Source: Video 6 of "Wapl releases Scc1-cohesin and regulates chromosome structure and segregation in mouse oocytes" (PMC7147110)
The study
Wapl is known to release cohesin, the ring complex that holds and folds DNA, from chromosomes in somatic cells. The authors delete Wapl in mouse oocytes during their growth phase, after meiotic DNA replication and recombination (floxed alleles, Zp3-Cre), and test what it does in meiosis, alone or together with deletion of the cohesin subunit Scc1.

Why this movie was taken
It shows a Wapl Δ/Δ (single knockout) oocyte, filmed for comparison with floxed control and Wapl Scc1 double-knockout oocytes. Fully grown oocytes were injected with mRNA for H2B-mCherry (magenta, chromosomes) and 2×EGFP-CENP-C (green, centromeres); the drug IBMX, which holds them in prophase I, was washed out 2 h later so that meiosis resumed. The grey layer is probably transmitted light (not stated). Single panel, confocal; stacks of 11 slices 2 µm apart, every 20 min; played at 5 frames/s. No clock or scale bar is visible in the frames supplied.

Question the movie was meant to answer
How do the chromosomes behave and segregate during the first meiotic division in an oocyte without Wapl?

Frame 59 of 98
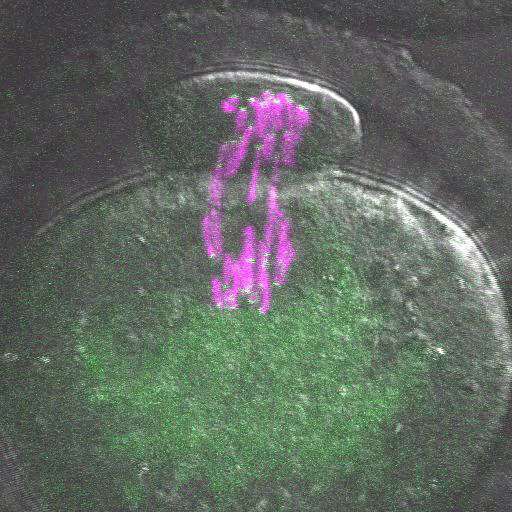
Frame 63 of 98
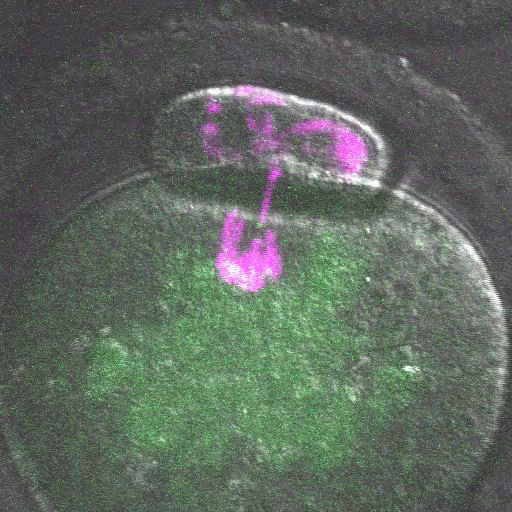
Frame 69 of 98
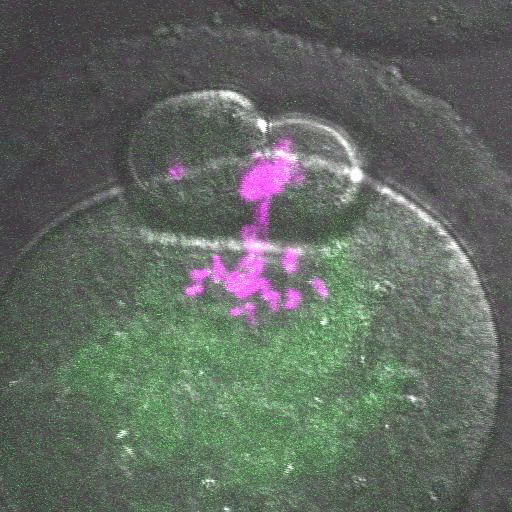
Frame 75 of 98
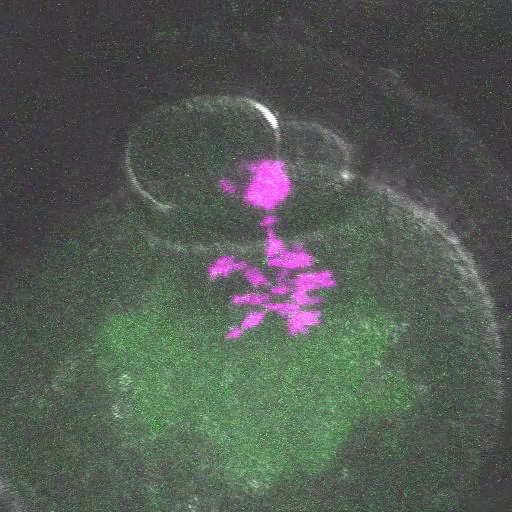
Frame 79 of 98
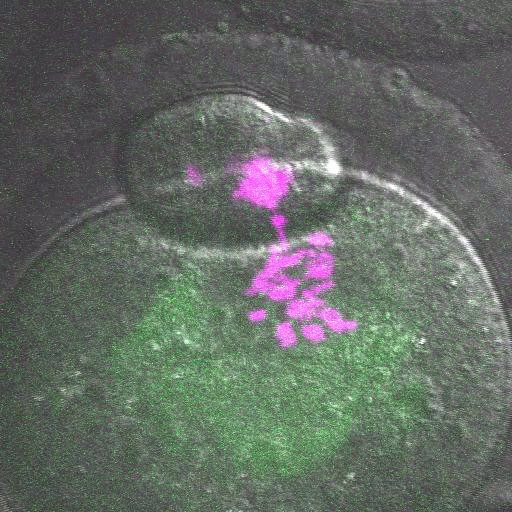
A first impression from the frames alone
A chromatin tether outlasts anaphase I by about 5 h, then parts with apparent recoil. Seen: after anaphase (frame 59) one strand persists, thins, carries a bead, and runs as a taut line from the polar-body mass to a rod near the neck (frames 83-88). From frame 89-91 a gap lies beside the bead, the oocyte end shortens into the column, and the gap widens. Inference: the link bore tension and then broke or was resolved. Uncleaved cohesin, catenated DNA or one merotelically held chromosome could each make it. Late resolution long after separase would normally have acted points to slow decatenation, a second cleavage process or mechanical rupture.

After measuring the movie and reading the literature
Chromosome bridge to polar body lasts five hours
In one of three filmed mouse egg cells lacking Wapl, a thin chromosome strand was still seen between the egg and its first polar body about four and a half hours after the chromosomes separated and was then lost; what held it and how it ended cannot be told from images 20 minutes apart.

What was not tested comes first. No call here identifies what holds the strand, measures tension, or images full depth; and only 1 of 3 Wapl-knockout movies shows a long-lived tether. The claim is therefore about one oocyte.

In that oocyte the long life is largely real. Images are stored twice, so the span from anaphase (frame 59) to the first gap beside the bead (frame 89) is 300 min. Stretched bridges at 59 are reduced to a thin strand by 61. The weakest point on the path between polar-body and oocyte chromatin is above background at ten successive time points from 67 to 85, and strand and bead are still joined at 87. From 91 on it is at background. Against this, signal nearly vanishes at 63-65, so identity of the early bridge with the later tether is inferred, and at 87 the rod is separate from the column in the image.

The parting is probably real. The gap beside the bead grows from 19 to 69 px while the oocyte-side end shortens into the chromosome column. The bead loses half its brightness at 89-91, hinting at a depth shift in the key interval, but at 93-97 it is bright again and unlinked. Departure from the imaged slices remains a rival at about 0.2.

Tension and recoil are not supported. Before parting, strand and rod form an elbow. Shortening is spread over several 20 min steps, slower than elastic recoil should be and compatible with a chromosome drawn into the forming array. Rupture, cutting at the midbody and topological resolution all remain open.

The other two knockouts show early bridges or laggards gone within 20-40 min as far as visible, with a later overlap in V2; V1, V4 and V5 show none in the time points viewed.

The paper shows this same bridge in Fig. 3A but stops about 40 min after anaphase onset. It says bridges 'could be resolved over time'; a reviewer asked about duration, which the answer did not give. The drawn Review Fig. 1 was not viewed. In cultured human cells, bridges that last about 10 h and break by actomyosin force are established. What is left as new is one unreported late fate of a reported bridge: a new case of a known kind. Faster, full-depth imaging with a damage marker on both stumps would show what ends it.

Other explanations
(1) The strand leaves the imaged 20 µm depth. For: bead dims by about half at 89-91; the microscope re-tracks the chromosomes. Against: bead is fully bright at 93-97 with no link, gap at background, stump shorter. Probability about 0.2. This is the reader's refuting test; no z-series is supplied, so it cannot be run in full.
(2) Separate chromosomes or fragments in line. For: weak or missing link at 63-65 and 87, low at 85, elbow at the rod. Against: link above background at ten successive time points 67-85; strand looks thinner than a chromosome by eye (width not measured). Probability about 0.15.
(3) Within a real bridge: rupture with recoil versus slow resolution or cutting at the midbody. Shortening is spread over several 20 min steps; elastic recoil is expected to be much faster (general knowledge). Not distinguishable.
(4) Late separase action. Not testable; separase is inhibited again before metaphase II according to a search abstract (PMC12436617), which makes it less likely.
(5) One merotelically held chromosome. Only bulk green was measured, no dots on the tether; not testable.

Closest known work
PMC7147110 (source; opened in passages): same bridges, same oocyte, no lifetime or parting found.
PMC7347108 (nearest known, opened in passages): in cultured human cells bulky bridges rarely break in mitosis or cytokinesis, last a median of about 10 h and break through actomyosin force. Same: a long-lived bridge that finally parts. Left as new: one example between a mouse oocyte and its polar body, without a shown mechanism.
PMC3816256 (opened in passages): Sgol2-deficient mouse oocytes show stretched bivalents at metaphase I; no lasting polar-body tether in the passages read.
PMC5820297, PMC10131833 (search abstracts only): midbody nuclease LEM-3/ANKLE1 processes trapped bridges in worm embryos and human cells.
PMC7508374, PMC7760350, PMC10654508 (search abstracts only): worm excess crossovers; polar-body midbody remnants; mouse oocyte midbody.
A last search on oocyte-polar-body DNA bridges could not be run, so absence from print is not established.

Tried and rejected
Recoil from tip shortening: measured, but 20 min steps and a probable focus shift make it unusable; the mask centroid also moves with what the mask includes. Residual thread in the gap: none at 91, 93, 95; the frame 97 profile failed because the bead fell in the selected component and is ignored, as are tip values at 75-83 for the same reason. At 85-87 bead-to-column (46-47 px) is not a gap measure because the rod was a separate component. CENP-C on the tether: bulk green only. Strand width and tension: not measured. A 10 h duration from raw frame count: rejected, images are duplicated.

